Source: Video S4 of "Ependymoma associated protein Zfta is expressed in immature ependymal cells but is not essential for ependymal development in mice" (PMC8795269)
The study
Ependymal cells line the brain ventricles and carry motile cilia that move cerebrospinal fluid. The authors examine where Zfta is expressed, what regulates it, and what happens to ependymal cells in Zfta tm1/tm1 mice, in which part of exon 3 and all of exons 4 and 5 are replaced with lacZ.

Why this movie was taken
It is the mutant half of a fluid-flow assay; Video S3 is the control. A live wholemount of the lateral wall of the lateral ventricle from a Zfta tm1/tm1 mouse is filmed through a fluorescence dissection microscope. Fluorescent 2 µm polystyrene beads (bright spots) were deposited on its surface from a glass micropipette; they report fluid movement, and no cells are labelled. Single greyscale view: anterior top, posterior bottom, dorsal right, ventral left. Recorded at 20 frames per second at room temperature; playback speed, scale and the age of this mouse are not stated.

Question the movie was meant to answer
Do beads move over the ventricle wall of a Zfta mutant, and if so along what paths and how fast, compared with control?

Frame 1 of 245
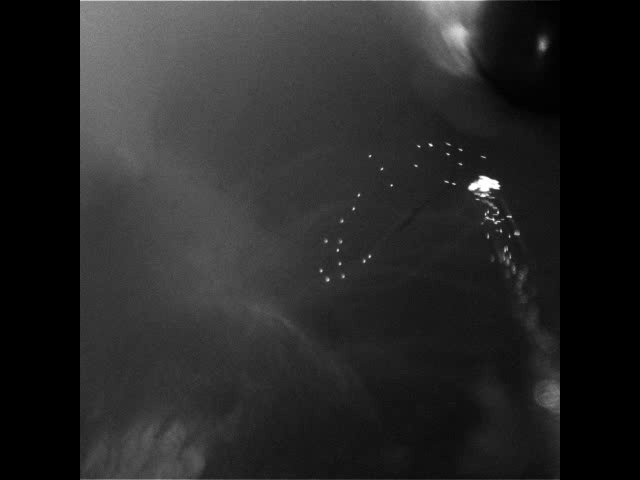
The lateral ventricle wall is lined by ependymal cells, each bearing a tuft of motile cilia. In normal mice these cilia beat with a strong effective stroke, and planar polarity aligns their basal bodies within and between neighbouring cells, so many small strokes add up to directed cerebrospinal fluid flow. In other work this flow runs anteriorly along the dorsal part of the wall, bends ventrally, then heads posteriorly and ventrally toward the foramen of Monro (PMC11870595). The cilia are not visible here, so the beads stand in for their combined output. The assay asks whether ependyma with disrupted Zfta, a gene best known for its ependymoma fusions, can still build cilia that are numerous, motile and aligned enough to drive that flow.

Beads have already left the dense cluster on the dorsal side, where the pipette tip probably sits; the blurred trail running posteriorly and dorsally from it is probably beads inside the shaft. The free beads form a curved band that reaches ventrally from the source and bends posteriorly, rather than an even halo. Those near the source are slightly drawn out along the band, as expected if they moved during the exposure, while the farthest look rounder, so they may be slower or out of focus. This suggests that the mutant wall is driving directed flow, but one frame cannot exclude a push from ejection or bulk drift.

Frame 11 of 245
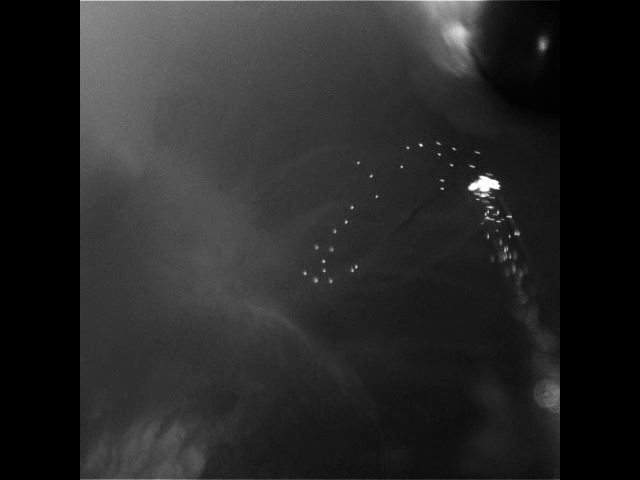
The mutant ependyma is very probably moving fluid along a curved, directed path, as coordinated ciliary beating would. Over about 0.65 s (bead steps show that this file skips recorded frames unevenly; times count the skipped frames at 20 per second), free beads first move ventrally, turn posteriorly and ventrally at the bend, then head mostly ventrally again at the leading end. The tissue and pipette stay still, so this is not stage movement, and uniform drift would not turn like this.

The pipette is not idle: beads travel up its shaft toward the mouth, the fastest quicker than the free stream, so fluid is leaving it. But beads just outside the mouth are the slowest free beads and those beyond the bend cover more ground, whereas an ejected jet should weaken with distance. Local ciliary pumping therefore fits better, although bead height above the cilia could also alter speed. Neighbours mostly travel together, as in viscous, orderly flow, but one close pair near the source swings apart, with one member barely moving. More beads leave the cluster's anterior edge.

This corrects my guess that the distant beads were slower; stationary beads also look stretched, so bead shape is a poor guide to speed.

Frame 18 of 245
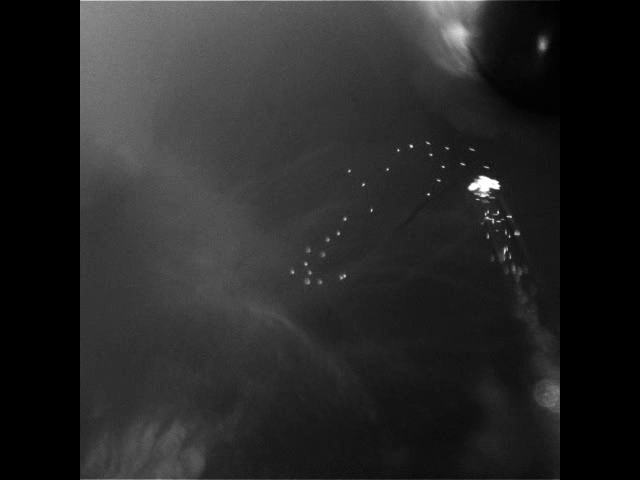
The mutant ependyma is still carrying fluid along the same curved route, at a steady pace over about 0.6 s. Free beads advance together with no surge or pause, which fits continuous beating by many cilia, whose strokes average out. The pipette still leaks: further beads run up the shaft to its mouth, and one more clears the cluster's anterior edge and joins the stream, so outflow delivers the beads even if it does not set their pace downstream.

The flow is sheared rather than uniform, which qualifies my remark that neighbours mostly travel together. Beads along the inner, posterior side of the bend outrun those on the outer side. Of the diverging pair near the source, one barely advances while the other sweeps ventrally and posteriorly. At the leading end, the sharper beads cover roughly one and a half to two times the distance of the blurrier ones, so height in the fluid probably matters. Cilia-driven flow should be fastest near the ciliary tips and weaken farther into the fluid, but focus alone cannot show which beads lie closer. Uneven ciliary output across the wall could also contribute.

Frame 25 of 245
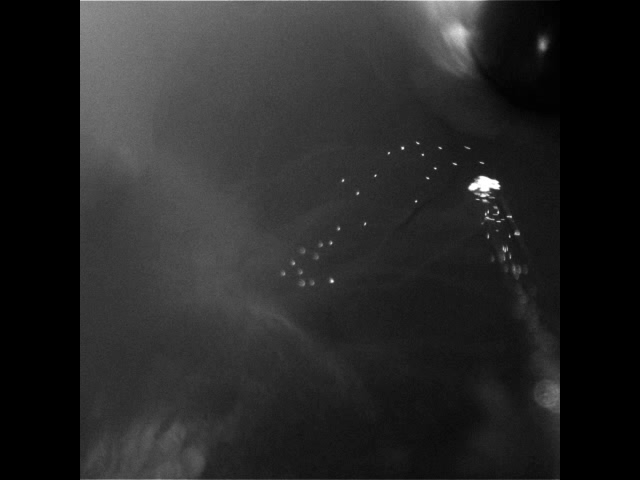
The mutant ependyma keeps fluid moving along the curved route while the pipette goes on leaking slowly. Over about 0.55 s no new bead clears the cluster, but two beads run up the shaft toward its mouth at least as fast as the free stream, while others stay stuck in the shaft. Fluid is therefore leaving even when no bead appears, so the gap in release does not show that ejection has stopped. The case for ciliary pumping rests instead on where the speed is.

Beads beside the source creep, those through and past the bend cover roughly two to three times as much ground, and several blurred beads at the leading end lag again. A jet would be fastest at its mouth; this stream is slowest there. Local ciliary output, surface shape or bead height could each contribute to the later differences. The near-source bead that barely advanced earlier now travels ventrally about as far as many of its neighbours, so it was neither permanently stuck nor in a lasting dead zone. Its partner continues ventrally and posteriorly, so the paths still diverge. Two beads on the posterior flank now overlap, which need not mean they touch.

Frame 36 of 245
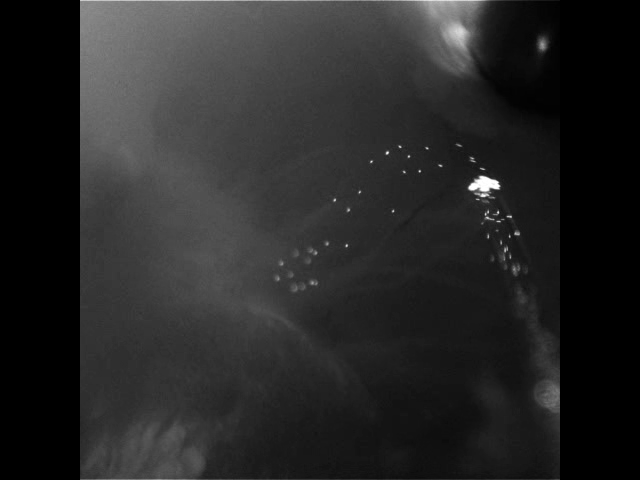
The mutant ependyma still carries beads at a steady pace, but the stream slows toward its leading end. Over about 0.95 s, sharp beads on the inner flank past the bend travel roughly three times as far as most blurred beads in front, so followers close in and the group bunches. Some individual beads also blur as they advance, so they are probably changing height relative to the focal plane, either carried away from the ciliated surface or over a curving wall. That would slow them without requiring weaker cilia there, though locally weaker or misaligned beating remains possible.

Two more beads leave the cluster and head anteriorly and ventrally, shortly after two beads in the shaft reached the mouth. Slow pipette outflow thus supplies them, but the stream downstream does not surge, so it does not look driven by a puff. One inner bead near the bend moves ventrally and slightly anteriorly while its neighbour heads ventrally and posteriorly, so nearby flow paths fan apart. The overlapping posterior pair separates slightly, so those beads had not stuck together.

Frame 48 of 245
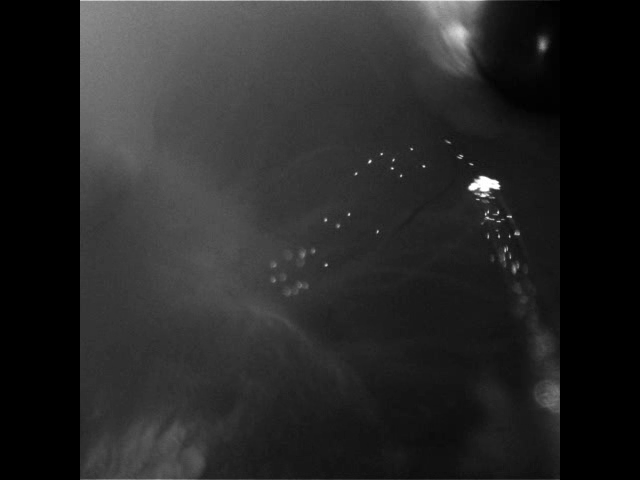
The mutant ependyma keeps driving a steady current, and this interval favours bead height over weaker cilia as the main reason the leading beads lag. Over about 1 s, the sharp bead on the posterior flank nearest the leading group travels about three times as far as the closest blurred beads and nearly twice as far as the softening bead beside it. Such a jump over a short stretch of wall is easier to explain by beads riding at different levels than by an abrupt loss of ciliary output. If so, that sharp bead should stay fast when it reaches the ground the blurred beads now occupy.

No bead clearly leaves the cluster, yet the stream advances in even steps, speeding up from the source through the bend.

The inner bead near the bend still drifts ventrally and slightly anteriorly, closing on a bead heading ventrally and posteriorly. Flow there therefore also converges in projection, either truly or across layers, rather than only fanning apart as I said.

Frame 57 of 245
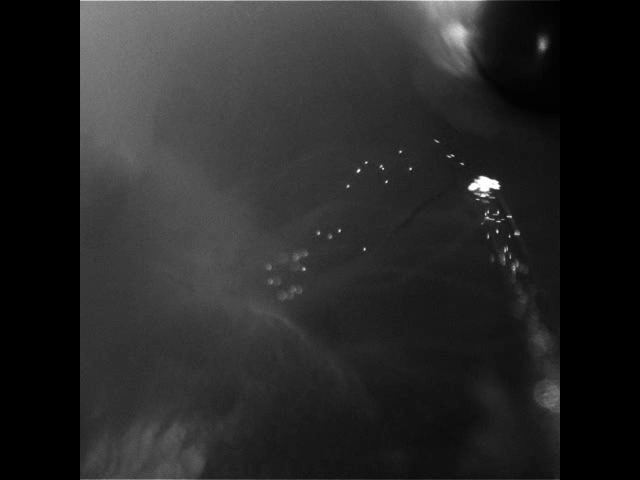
The mutant ependyma still moves fluid quickly along the route where the leading beads lag, so weak ciliary beating there is unlikely to be the main cause. Over about 0.75 s, the sharp bead on the posterior flank reaches the dorsal edge of the blurred group without slowing or defocusing, covering roughly three times the distance of its closest blurred neighbours. This is what I predicted if beads ride at different heights, although it has only entered the edge of the group. Which layer lies nearer the cilia remains unknown.

No bead clearly leaves the cluster, but the stream advances steadily, again moving faster past the bend than beside the source. That is consistent with continuing ciliary pumping rather than fresh ejection.

At the bend, the two converging beads now almost overlap: one travels ventrally and posteriorly, the other almost straight ventrally. Their paths may be merging, or crossing in different fluid layers; the next moments should help distinguish these.

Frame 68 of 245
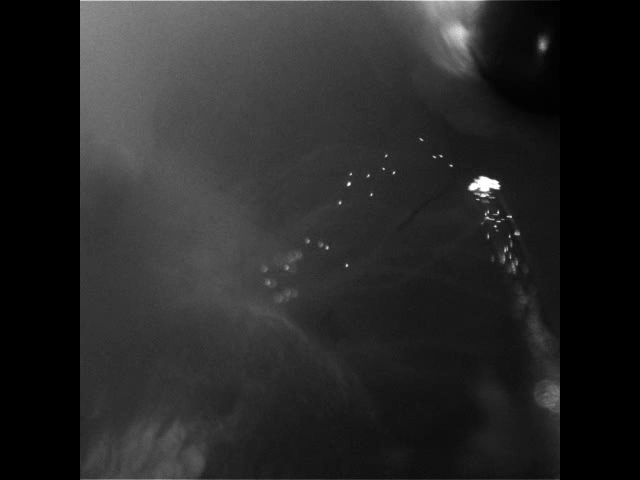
The mutant ependyma keeps the main stream moving, but the effect of bead height on the slow leading group is less clear-cut than I thought. Over about 0.9 s, the sharp bead crosses into the blurred group, turns almost straight ventrally, then softens and drops to roughly half its earlier speed. It still outpaces its blurred neighbours, so a layer difference remains likely. My prediction that it would stay fast holds only at first, and changing height or weaker local ciliary drive could both explain the slowing.

At the bend, the two close beads separate rather than merge: one continues ventrally and posteriorly, while the other almost stops as neighbours stream past. This is the same bead that barely moved beside the source at the start. A bead that stalls in two places is probably riding low enough to catch on the surface or cilia, although a slow layer or a small eddy is possible. A tissue-wide pause in beating would have slowed its neighbours too.

No bead clearly leaves the cluster, yet the current does not flag.

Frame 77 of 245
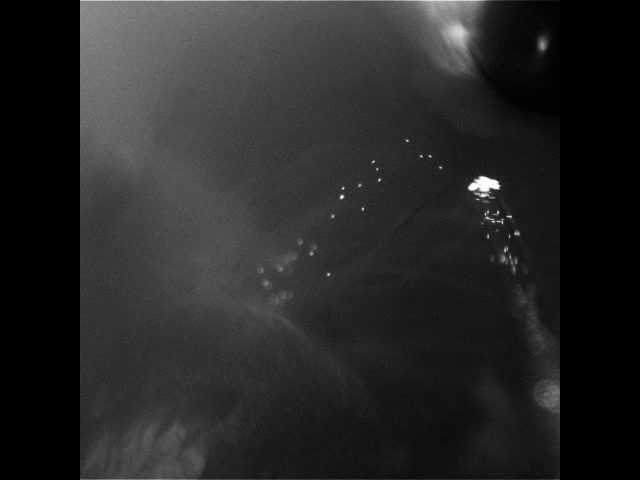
The mutant ependyma keeps fluid moving, and the bead that almost stopped at the bend gets going again. Over about 0.75 s it barely moves at first while neighbours continue past, then heads ventrally in the last 0.2 s or so at close to their speed. Counting the earlier stall it has been held for a little over a second, probably by contact with the surface or cilia; a lasting patch of failed pumping is less likely, since neighbours pass at full speed.

Farther along, a sharp bead travels about twice as far as the softer one beside it and draws level, passing just posterior to it. Such different speeds at nearly the same place again favour separate fluid layers over weak cilia there. The sharp bead on the posterior flank moves fastest, while the bead that entered the blurred group stays slow and softens further, so changing height probably explains much of its slowing.

No new bead clearly leaves the cluster, and those already near it keep moving ventrally.

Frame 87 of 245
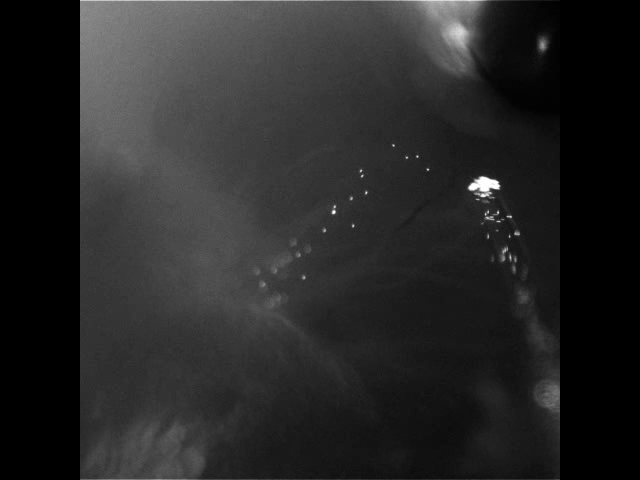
The mutant ependyma keeps pumping, and its current now looks like streams funnelling together ventrally. Over about 0.85 s, beads past the bend head more posteriorly than ventrally, while the fast bead on the posterior flank turns almost straight ventrally, so their routes converge on the slow leading group. Such turning probably reflects how ciliary beat direction and wall shape vary along the surface. In normal mice, flow from the anterior part of this wall heads posteriorly and ventrally toward the foramen of Monro (PMC11870595), but no such opening can be identified here.

All beads around the bend now move, with none stalled, which supports a brief hold rather than a patch of failed cilia. The last-released beads draw away from the pipette at a steady pace although no new bead follows; a bead moving up the shaft shows that slow outflow continues, but the free beads still speed up away from the mouth, unlike a jet. The flank bead covers about four times the distance of the blurred beads, so the likely height difference persists.

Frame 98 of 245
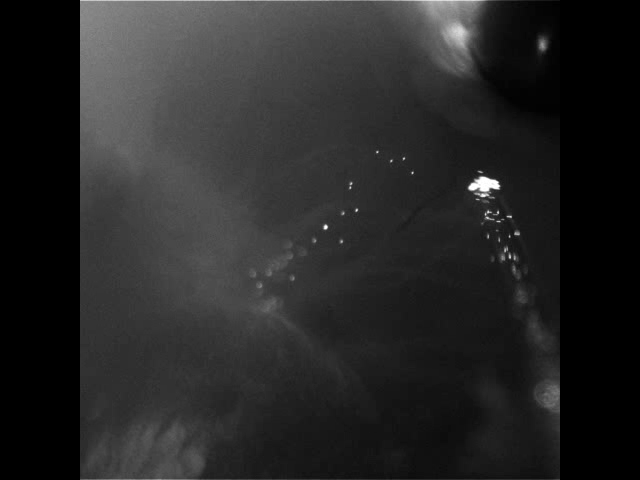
The mutant ependyma keeps its directed current going, but the slowing near the ventral end now looks like a property of that place rather than of individual beads. Over about 0.9 s the fast flank bead keeps heading ventrally into the slow group, softens and drops to roughly two-thirds the speed of beads just past the bend, as an earlier sharp bead did. Two beads repeating this suggests that the flow there carries beads to another height, or that the wall curves away. Weaker or misaligned beating there is therefore harder to dismiss than I implied.

Beads near the source now cover almost as much ground as those past the bend, so they probably sped up on leaving the sluggish water around the pipette. Past the bend, a trailing bead catches its neighbour until the two overlap, consistent with shear between nearby layers. About midway a new bead emerges at the cluster's anterior edge and lingers, after a bead in the shaft reached the mouth. Slow outflow probably brought it there; the absence of a downstream surge means that outflow is not what drives the stream.

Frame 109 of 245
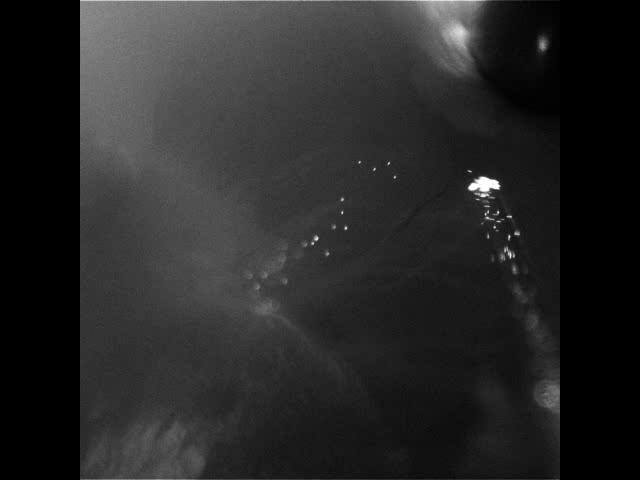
The mutant ependyma keeps its current running, and beads at nearly the same place still slide past one another, as expected in fluid sheared above a ciliated surface. Over about 0.95 s, the overlapping pair past the bend comes apart with the smaller, sharper bead now in front, so one overtook the other and they had not stuck. At the bend, the posterior of two close beads travels about 1.4 times as far as its partner, and their gap widens.

The ventral slow zone also looks more like a property of the place. The flank bead drops to less than half the speed of beads past the bend, and another softening bead slows as it turns ventrally into the group. Wall curvature, height above the cilia and weaker ciliary drive remain possible causes.

The bead lingering at the cluster drifts ventrally at roughly half the speed of free beads ahead, consistent with gradual entrainment. Several beads are moving up the shaft toward the mouth, so outflow continues, but the stream does not surge.

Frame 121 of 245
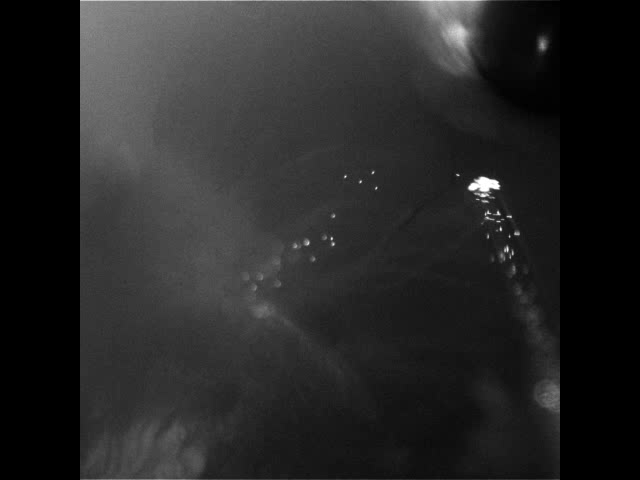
The mutant ependyma keeps drawing fluid around the same bend, and the bead that lingered at the cluster has now joined the current. Over about 1 s it moves ventrally into open fluid, at roughly two-thirds the speed of the beads ahead rather than half. That gradual pick-up fits entrainment out of sluggish water by the pipette; no other bead clearly leaves, although more are moving up the shaft. The four beads at the bend cover similar distances, the leading ones turning more posteriorly than the most anterior trailing one. A route that successive beads follow probably reflects local ciliary beat direction and wall shape.

Past the bend, one sharp bead travels about twice as far as a softer bead ahead and slips between it and a posterior neighbour. Farther on, the small bead that had just overtaken its partner seems to run up against the image of the next bead. Both fit shear between layers. The flank bead slows further, to about a third of the speed at the bend, so the ventral slow zone persists.

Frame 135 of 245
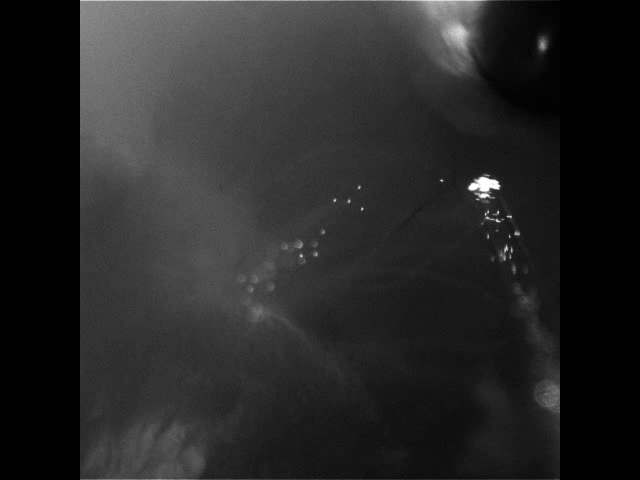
The mutant ependyma is still driving strong flow close to where beads have been slowing, so that zone cannot be uniformly sluggish. Over about 1.15 s, the small sharp bead past the bend crosses the image of its softer posterior neighbour, emerges ahead and closes on the next blurred bead. It is the fastest bead in the field, covering nearly twice the distance of the neighbour it passes and about three times that of the blurred bead it now overlaps. This qualifies my view of the slow zone as a property of the place: at its edge, layer matters at least as much. Farther ventrally, beads still creep at roughly a quarter of the speed at the bend, where weaker ciliary drive remains possible.

At the bend, the two leading beads swing more posteriorly than the most anterior one, repeating the turn earlier beads made. The last-released bead gains speed gently, averaging about three-quarters of theirs. Several beads in the shaft reach the mouth in this interval; the bend beads do not speed up in step with them, so arrival of beads, not a stronger push, is what changes.

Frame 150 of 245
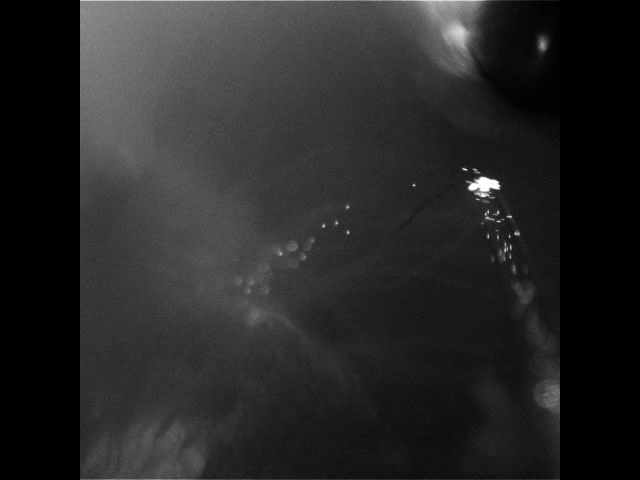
The mutant ependyma keeps carrying beads through the bend, and the cluster now supplies it again: over about 1.25 s two beads emerge at the anterior edge and drift ventrally, somewhat slower than the bead ahead. They appear just after a group of beads travelled up the shaft to the mouth, so the pipette's slow outflow sets the timing of release. The bead ahead speeds up until it matches those at the bend, rather than three-quarters of their speed, as earlier beads did on leaving the sluggish water near the pipette. The bend beads keep even steps, fitting steady ciliary pumping there.

All four bend beads now head more posteriorly than ventrally, repeating the route of earlier ones. Farther on, the small sharp bead turns almost straight ventrally and roughly halves its speed over the interval. It still outruns its blurred neighbours two- to threefold, so layer and place both seem to matter. The leading group creeps at about a fifth of the bend speed.

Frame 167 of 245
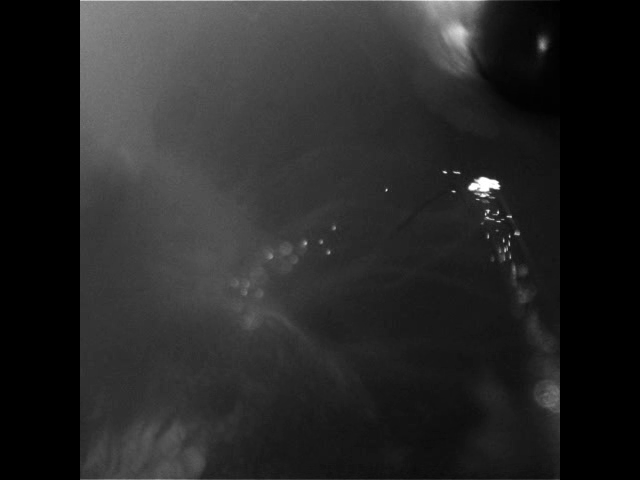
The mutant ependyma keeps the current running while the cluster supplies it again. Over about 1.4 s, the two beads released earlier move ventrally at an even pace, roughly two-thirds that of most free beads, and a third leaves the cluster's ventral edge. The lone bead ahead first outpaces those at the bend, then slows by about a third to near their speed as it starts to turn posteriorly. One bead rises through the shaft meanwhile, so the pipette still leaks, but a change in outflow should have shown most in the newly released beads, and they hold their pace. A local change in ciliary flow or bead height is more likely.

All four bend beads sweep ventrally and posteriorly, and the leading one now overlaps a blurred bead travelling at under half its speed. The small sharp bead beyond softens and slows, though it still outruns its blurred neighbours about one and a half- to twofold. It is another bead to lose focus and speed there, probably because flow carries beads into a slower layer; weaker ciliary drive could add to this.

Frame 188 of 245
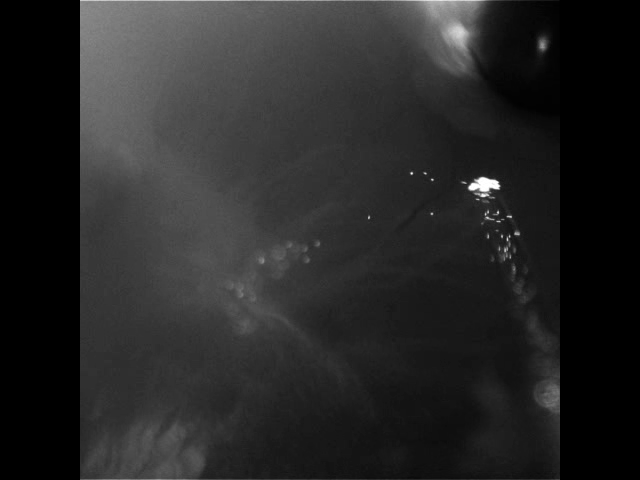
The mutant ependyma keeps steering fluid along the curved route, but flow is now as fast near the source as at the turn. Over about 1.75 s, the newly released beads travel ventrally about as far as the lone bead ahead, which bends from ventral to mostly posterior without clearly slowing. More beads are leaving the cluster, with another just emerging, and a bead in the shaft travels up to the mouth, so slow outflow continues. A simple jet should fade with distance and would not readily make that turn, so ciliary pumping probably still dominates.

The bead from the cluster's ventral edge cuts posteriorly early and diverges from its siblings, so nearby paths fan apart. The four beads past the bend soften and slow to roughly half to three-quarters of the upstream speed; the leading group creeps far slower. That again fits entry into slower layers or weaker ciliary drive.

One of the two beads I counted at the anterior edge was two beads, now separated.

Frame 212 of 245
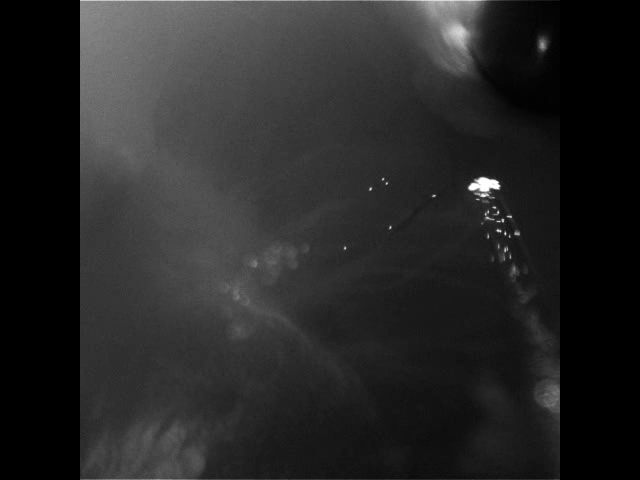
The mutant ependyma keeps a strong current running, and the newest bead again gathers speed after release: over about 2 s it leaves the cluster's anterior edge and roughly doubles its pace. This resembles entrainment out of sluggish water by the pipette. Three beads climb the shaft at about the pace of the free stream or slower, well below the fastest shaft beads at the start of the movie. Outflow has probably weakened, yet the stream ahead has not, as expected if the cilia drive it.

The lone bead at the turn barely moves for the first 0.35 s, then resumes at about the speed of the others, more posteriorly than ventrally. Brief contact with the surface or cilia is more likely than failed beating. The leading newly released bead is beginning the same posterior turn, while the rearmost of its trio closes on the middle one.

The four former bend beads blur further and slow to roughly a third of the upstream speed, consistent with a slower layer or weaker drive there.

The ventral-edge bead now runs nearly parallel to the trio's leader, so the fanning I described was limited.

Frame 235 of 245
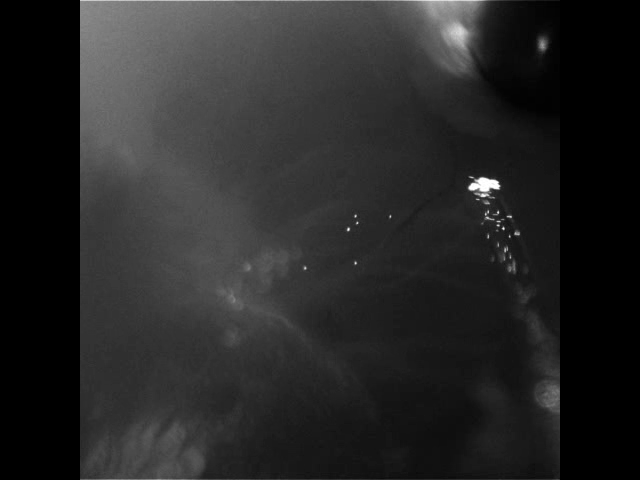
The mutant ependyma now drives a remarkably even current through the turn. Over about 1.95 s all six sharp free beads cover distances within roughly 10% of each other, and none stalls. The newest bead, once up to speed, keeps pace with the rest, although only one bead begins to show at the cluster's anterior edge. Beads in the shaft still rise to the mouth, but no faster than the free stream. Reaching a shared speed well away from the mouth fits entrainment into cilia-driven flow better than a jet, which should fade with distance.

The paths turn locally. The trio swings mostly posteriorly, while the lone bead ahead and the bead from the cluster's ventral edge bend back ventrally. Regional differences in ciliary beat direction or wall shape probably steer these turns. Within the trio, the posterior bead of the close pair slips ahead of its partner.

The lone bead stays sharp and fast as it reaches the blurred former bend beads, which slow to about a fifth of its speed. So contrast favours separate fluid layers over local ciliary failure, though its own slowing could still follow.

